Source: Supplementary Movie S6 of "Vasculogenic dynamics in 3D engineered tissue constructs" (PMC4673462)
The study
The authors seed human umbilical vein endothelial cells (HUVECs) together with human dermal fibroblasts, in fibrin, onto macroporous PLLA/PLGA scaffolds. They film the living constructs by confocal microscopy over days and use image analysis to study how the endothelial cells behave.

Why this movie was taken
The caption gives only the movie number and the text does not cite it. From its place in the file order and its look, it probably belongs to the part on how connections between endothelial structures arise, but this is not certain. A single panel shows one red channel, most likely RFP-expressing HUVECs; fibroblasts are not visible as a separate colour. No drug treatment is indicated. Time-lapses in the study were z-stacks taken once per hour, shown as 2-D projections, with a pause for medium change about every 48 h. No clock or scale bar is printed; the exact culture day and scale are not known.

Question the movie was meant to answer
How do the shape and arrangement of the endothelial cells change over time in the construct, and how do any connections between them come about?

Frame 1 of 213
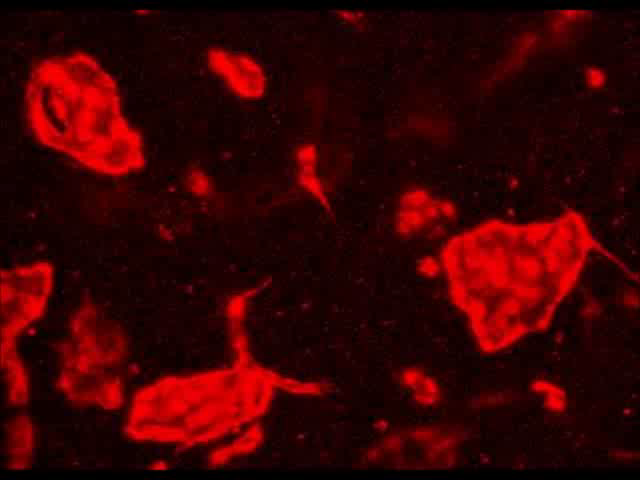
The endothelial cells (HUVECs, probably RFP-expressing) are still in separate islands, so the construct appears to be at a pre-network stage. They share a fibrin gel on a porous polymer scaffold with dermal fibroblasts, which are not visible here. In comparable cultures, fibroblasts secrete VEGF, HGF and matrix, and endothelial cells respond by adhering to one another through VE-cadherin, digesting fibrin with proteases, sprouting behind filopodia-bearing tip cells and hollowing out lumens. Separate structures join when sprouts meet or when whole structures grow or move into contact; the movie should help tell these routes apart.

Several large islands have bright continuous rims around mottled interiors, which suggests many cells packed together or lining a flattened sac, though a projection cannot separate these. One island encloses a dark slit, possibly an early lumen or just a gap between cells. Sprouting has already begun: one island sends out two processes from the same corner, one of them thick with a fine tip, and the largest draws a corner into a long, thin process, perhaps under tension. Between the islands lie small clusters, an elongated cell with a tapered end, and rounded bodies that could be unspread or dying cells. No bridge clearly joins two of the large islands yet.

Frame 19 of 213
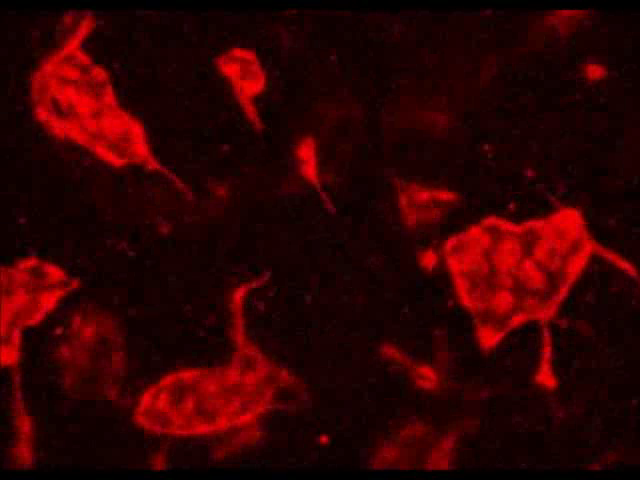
The endothelial islands have moved into active sprouting, and one connection has appeared. The largest island is now joined to a small, previously separate cell below it: a faint, beaded thread spans the gap first, then becomes continuous and thicker. This supports joining by a thin process rather than by whole islands moving together, though which partner sent it is unclear. VE-cadherin contacts probably stabilise it, and the island's indented lower edge suggests tension. The island's older lateral process has also thickened.

The upper-left island elongates and grows sprouts from both ends, while its slit narrows, so that slit was probably not a stable lumen. The small cell beside it spreads and then extends a tail, so at least some of the rounded bodies were alive and unspread.

Sprouting is also reversible. The lower island loses its lateral process, while its upright one shortens and then re-extends, as expected when protrusions lacking a stable partner probe the fibrin.

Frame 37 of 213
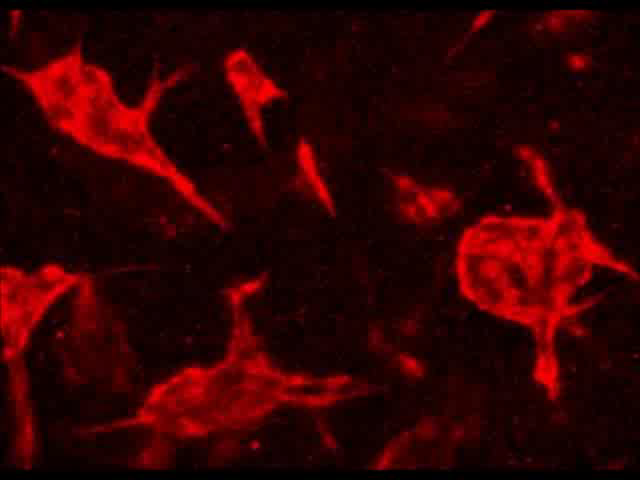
The HUVEC islands are converting from compact bodies into multi-branched ones, feeding cells or membrane into sprouts. The upper-left island tapers into its lengthening lower sprout, loses most of its thick upper process, and sends a forked branch from its flank. The lower island regrows processes at its right end and adds one at its left while its body narrows, so the earlier lateral loss was not permanent.

The largest island's free lower corner pulls in quickly and its outline rounds, probably by actomyosin contraction. Its link to the small cell below persists and thickens, and a new sprout grows from the opposite corner. Dark spaces widen between strands inside it, consistent with cell rearrangement or early lumens, though the projection cannot decide.

The rounded body beside it stretches toward the neighbouring small cluster, then disappears as a separate object; it probably joined that cluster, but could have left the imaged depth. The left-edge island's long probe thins and fades without a visible partner. Large islands remain unconnected.

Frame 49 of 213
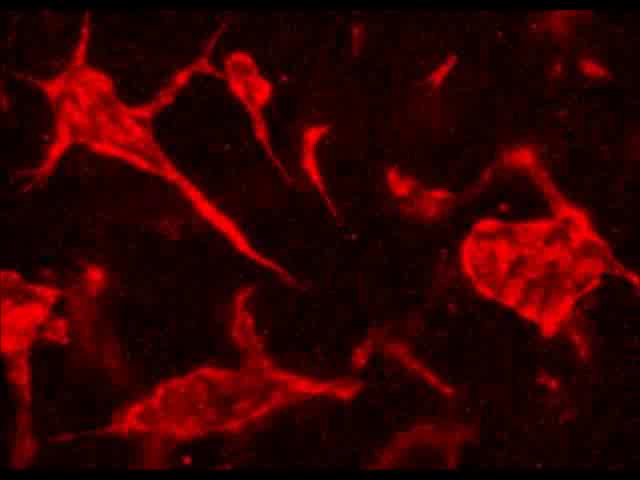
The HUVEC islands are now reaching toward neighbours with long sprouts, but contacts are still being made and lost. The upper-left island's main sprout advances steadily while its body narrows, suggesting that cells or cytoplasm move into it. Its flank fork resolves into one dominant branch that reaches the adjacent small cell, though overlap in depth could mimic contact. A new sprout from its opposite corner grows and branches at the tip, so it is extending in several directions.

The largest island's upper sprout bends toward the small cluster, and a faint thread spans the gap, a likely early bridge. Its lower link thins late and then collapses into a pointed corner, leaving a small fragment below. That connection was therefore not stably anchored as I suggested; the attached cell may have been pulled in by actomyosin contraction.

The lower island's right process briefly appears to meet a small cell, then a gap shows. The left-edge probe retracts. Large islands remain separate.

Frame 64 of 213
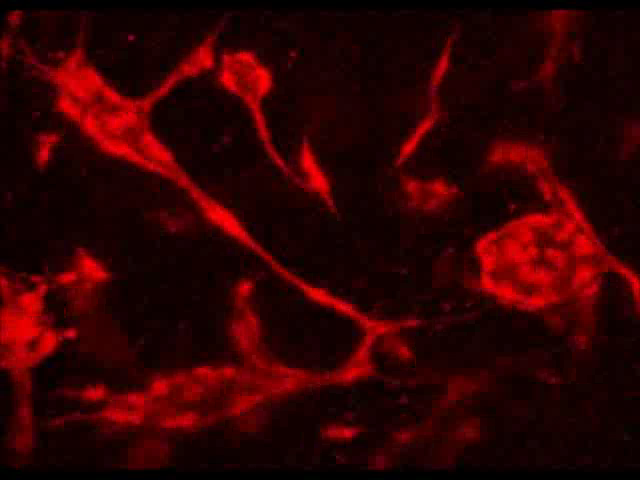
The HUVEC network makes its first visible link between two large islands, and it forms where sprouts meet while the island bodies stay apart. The lower island's right process first becomes continuous with the small cell ahead of it and turns upward, with fine projections at its tip. The upper-left island's long sprout keeps advancing, meets that tip, and the joint thickens into a Y whose third arm reaches faintly toward the largest island. Filopodial contact reinforced by VE-cadherin is the likely mechanism; a shared lumen is not shown.

Smaller cells link similarly: one cell's tail reaches the neighbouring spindle cell, and part of the small cluster stretches away to join an elongated cell above.

Unpartnered sprouts are pruned. The upper-left island's lower-left sprout withdraws, leaving a fragment, and the largest island rounds up with clearer internal dark spaces. Its faint bridge to the cluster fades, so that was not a lasting link, and the flank branch's contact with the adjacent cell now looks doubtful, with a narrow gap.

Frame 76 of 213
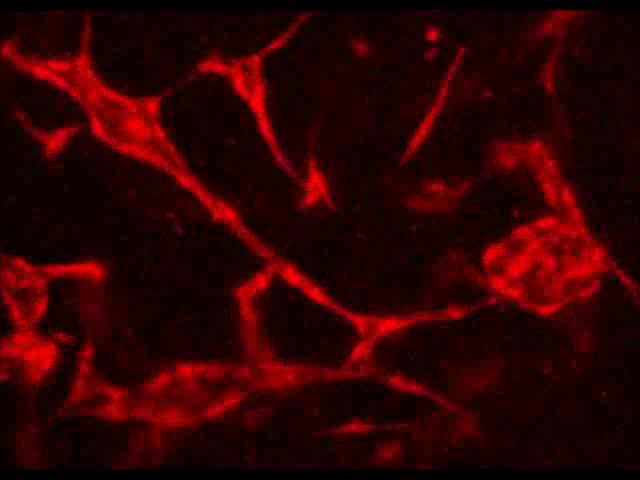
The HUVEC sprouts now enclose a mesh, as the three large islands come into a common network. The Y-joint's faint third arm thickens and its thin tip reaches the largest island's lower corner, while that island's body stays put. The lower island's upright process meanwhile grows a fine tip that meets the long strand's side, closing a loop of matrix. A sprout can therefore join the flank of an existing strand as well as another tip. Filopodial contact followed by VE-cadherin junctions would explain this; continuous lumens remain unproven.

The upper-left island's flank branch finally meets the adjacent cell, which changes from round to stretched and sends a process away. As that contact forms, the branch's base thins to a beaded thread. The leading cell is probably being pulled off its parent island, so connection here looks more like a partner exchange than a net gain.

The lower island also extends a new sprout beyond the joint and an upright one from its left end, so exploration continues.

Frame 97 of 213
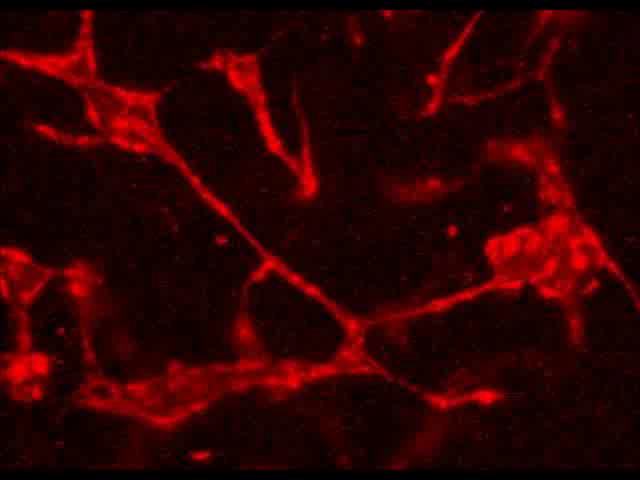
The HUVEC network is now remodelling under load: its main links persist while cells redistribute and strands thin. The long strand narrows and straightens, and the arm to the largest island becomes taut, suggesting actomyosin tension. At the Y-joint, a bright mass shifts toward the lower island, leaving the joint faint before it partly refills; a cell probably migrated along the strands. The loop-closing process likewise thins to a thread.

The left-edge island joins through its lateral process and the lower island's upright sprout. A small cell beside the upper-left island rounds up, then elongates and attaches to its flank, so single cells are also recruited. The sprout beyond the joint meets a spindle cell, which disappears as a separate object; the sprout's end then swells and advances while its base thins.

The flank branch's thread breaks as its leading cell stays with its new partner, supporting partner exchange. The largest island breaks up into rounded lobes with dark gaps, consistent with loosening or cell rounding, though death cannot be excluded.

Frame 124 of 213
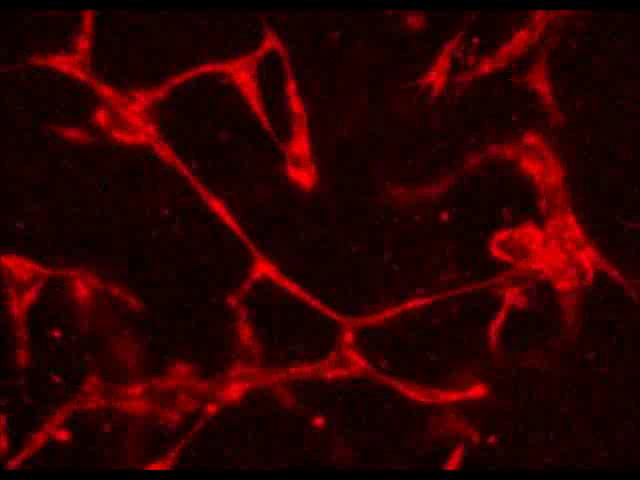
The HUVEC network is now gaining links at one end while losing them at the other, with cells shifting out of the island bodies into strands. The upper-left island joins the cell pair it had earlier lost: a faint thread spans the gap first, then thickens into a cord. Within that pair, the second cell's process extends until it meets the first cell's far end, closing a narrow loop around matrix, which is not evidence of a lumen.

The strand that had closed the larger loop parts for a time, leaving a stub on the long strand and a blunt process on the lower island, then spans the gap again. Loss and renewal at one site suggest that the two ends keep probing the same path.

The lower island quickly sends two new sprouts away from the network. Its body thins and becomes patchy, and one sprout's base narrows to a beaded thread, probably because cells migrate outward. Its link to the left-edge island breaks, so that join was temporary; the freed lateral process then re-extends. The rounded cluster nearby detaches and sheds small bodies, possibly dying cells.

The largest island compacts, sprouts again from its underside and connects with the elongated cell beside it, which argues against wholesale death. The sprout beyond the Y-joint thickens at its base but advances little.

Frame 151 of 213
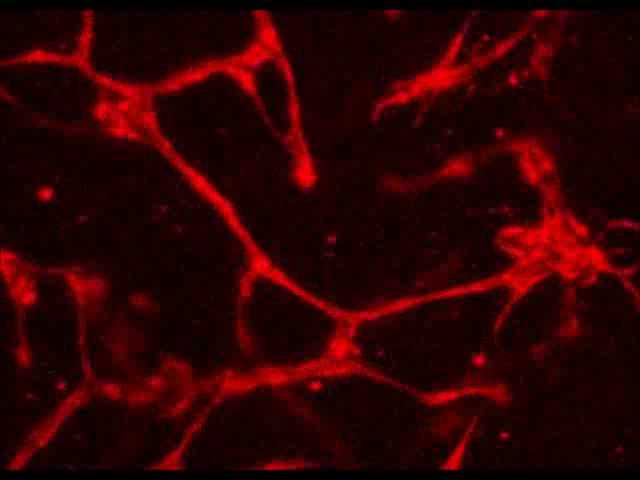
The HUVEC network is consolidating: most strands shared between partners thicken while free ends keep exploring. The long strand and the cord to the cell pair clearly widen, the arm to the largest island more modestly, and the lower sprout's beaded base becomes a continuous cord. Cells or cytoplasm are probably moving out of the island bodies into these routes, since the lower island slims toward a strand, though lumens remain unproven. The loop-closing strand is an exception: its foot on the lower island becomes faint, so not every shared strand is reinforced.

The left-edge island rejoins the lower island: its lateral process loses its free end as a thin branch descends and meets the other's left corner. A broken link can therefore be replaced by a new route.

At the upper right, a cell group fans out filopodia-like projections, advances, then resolves to one dominant point, as expected of tip-cell probing. The largest island's looped lobe compacts, so it was probably not a stable lumen; its upper strand thins and beads, while curled processes emerge from its outer corner. The sprout beyond the Y-joint again thins at its base, its tip creeping forward without a visible partner.

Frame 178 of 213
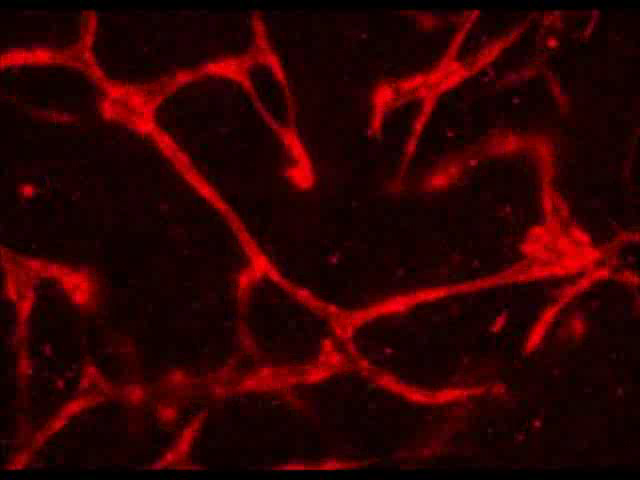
The HUVEC network is recruiting a free-moving cell while shedding strands from the lower island. An elongated cell below the network leaves its starting place, passes the tip of the sprout beyond the Y-joint without staying there, and crosses the gap as a straight rod. Its leading end then meets a short process on the largest island, forming a continuous cord. Whole-cell migration is thus another route to connection, probably sealed by VE-cadherin.

The sprout beyond the Y-joint thickens at its base and becomes continuous with the joint, while the joint's link to the lower island thins, so the junction is being rerouted. The left-edge island's rejoining branch fades and its end blunts; that replacement was also temporary. The lower island breaks into rounded lumps and its lower sprout separates, suggesting cell departure or death.

The upper-right group grows a second sprout to the faint tip of the largest island's upper strand; contact looks brief or unproven. The largest island compacts, and its main arm thickens, consistent with reinforcement under tension.

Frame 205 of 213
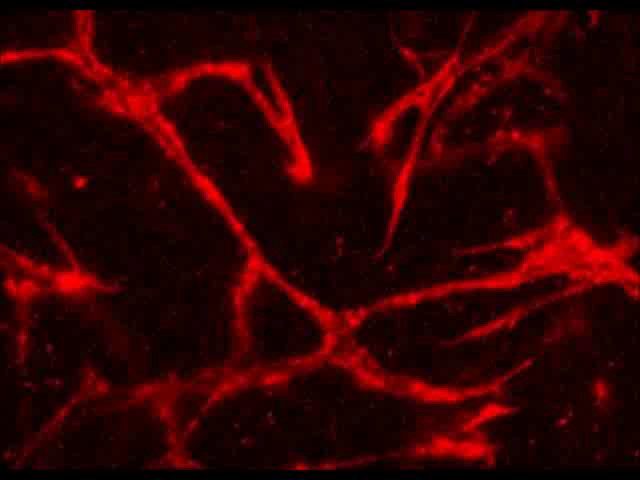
The HUVEC network is repairing its backbone while testing and discarding side links. The Y-joint's connection to the lower island refills into a thick bridge, the loop-closing strand thickens, and the lower island smooths into a continuous cord. I was therefore wrong to expect the joint to bypass it, and its lumpy phase was probably rearrangement more than death. Its detached lower sprout rejoins by a thin thread that soon breaks; a thicker branch from farther along the body replaces it, and a thin thread then forms again.

The recruited cell briefly spans from the largest island to the sprout beyond the Y-joint, then lets go of the island. It shortens to a rod on the sprout's tip, slides past it and ends up as a separate body beyond, back on the side it came from. Whole-cell bridging was thus transient and the cell reversed its course. The sprout now grows its own fine tip toward the largest island, which spreads and sends several tapered processes back into the gap.

The upper-right group's second sprout grows past the island's upper strand, which thins and fragments, so their contact did not last. Its other sprout nearly reaches the cell pair, then retracts, consistent with filopodial probing without stable adhesion. The pair loses its upward process, perhaps opening its loop.

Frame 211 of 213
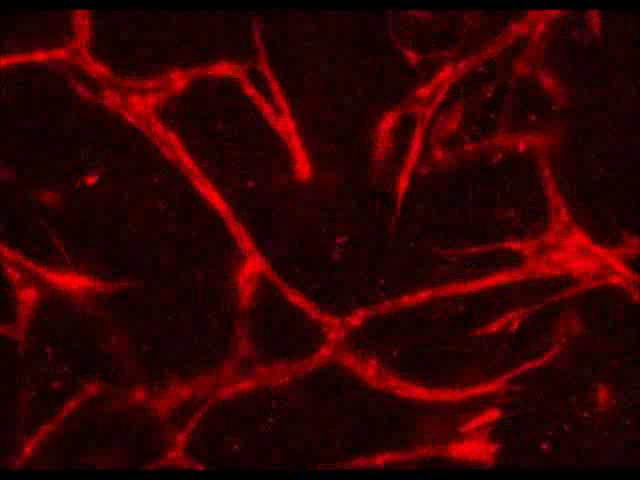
The HUVEC network keeps its backbone while its free ends go on probing and its side links turn over. The sprout beyond the Y-joint becomes smoother and more even, and its own fine tip lengthens, curving up toward the underside of the largest island without a clear bridge. The recruited cell was not incorporated: its short body lies apart from the sprout, close to a bright cell mass at the lower edge, which it may be joining. The sprout therefore gained reach by extending its own process. Opposite it, the island's lower process shortens. Its upper strand instead gains a broad, tapered base, so that strand was not being lost outright.

The Y-joint tightens into a compact crossing, consistent with tension. The loop-closing strand brightens at its top but stays faint below, perhaps because a cell has shifted along it. The lower island's left end becomes patchy, and its lower sprout keeps only the newer thread as the other branch fades.

The upper-right sprouts withdraw without a partner. The cell pair regrows its upward process, so that loss was temporary. None of this demonstrates a lumen.

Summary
Endothelial cells (HUVECs) turn compact multicellular islands into a branched network by sprouting, contact, selective retention and redistribution of cells. Times are frame numbers. Each image is repeated three times, so the file holds 71 distinct time points; if stacks were hourly, three frames are about one hour and the movie covers about 70 hours, though no clock confirms this. At frame 1 the islands are mostly separate, with a few sprouts. By frame 49 they are multi-branched and send long sprouts toward neighbours, while an early link to a small cell has collapsed. By frame 64 (about 21 hours on that scale) sprouts from two large islands have met at a Y-joint, and by frame 76 a third arm reaches the largest island. From frames 97 to 151 the backbone straightens and then thickens, while island bodies slim, suggesting that cells move into strands; one loop opens and closes again. From frames 151 to 211 side links form, break and sometimes re-form, and the long strand and the arm to the largest island persist. Protrusive probing, cadherin adhesion and actomyosin tension probably drive this, as in other endothelial systems; none was labelled here.

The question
The movie answers this partly. Shape change is clear: broad islands at frame 1 become tapered, branched bodies by frame 49 and mostly cords by frames 151–211, and the largest island's projected area roughly halves between frames 1 and 151. Connections arise mainly when sprouts cross gaps while island bodies stay apart, joining tip to tip (frames 49–64) or tip to strand flank (64–76). Small cells also act as intermediates (49–64). One migrating cell joins the largest island by frame 175, bridges to another sprout at 181, lets go by 184 and moves back past the sprout by 205, so it adds no lasting link. Many contacts are temporary, as at the left-edge island (joined, lost, rejoined and lost between frames 79 and 178). Depth projection leaves some contacts uncertain. Without lumen, junction or fibroblast labels, the movie cannot show perfusable vessels, the adhesion mechanism or what guides the sprouts.

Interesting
First, the flank branch's leading cell leaves its island for a new partner, with the thread broken by frame 85, yet a faint thread spans the gap again by about frame 100 and is a cord by 124. Competing adhesion and tension could drive this exchange; in developing vessels, regression can likewise run as anastomosis in reverse, by cell migration [PMC4401640]. I am fairly sure of the sequence, not the cause; mosaic labelling, VE-cadherin imaging and mild myosin inhibition would test it.

Second, thin, beaded threads can have opposite fates, even at one site: the flank thread first breaks and later thickens, whereas the lower sprout's beaded base becomes a cord by frame 151 but has separated by 178. Cell entry may decide survival. Confidence is moderate; nuclear tracking and laser cutting could separate cell supply from tension.

Third, the cell pair's lower tip shifts by only about 3% of the field's width from frame 97 to 211 while the attached strands rearrange. It may be anchored to scaffold, dense matrix or a fibroblast. The stability is fairly clear, but the anchor is a guess; imaging scaffold, fibrin and labelled fibroblasts, then ablating the contact, would test it.

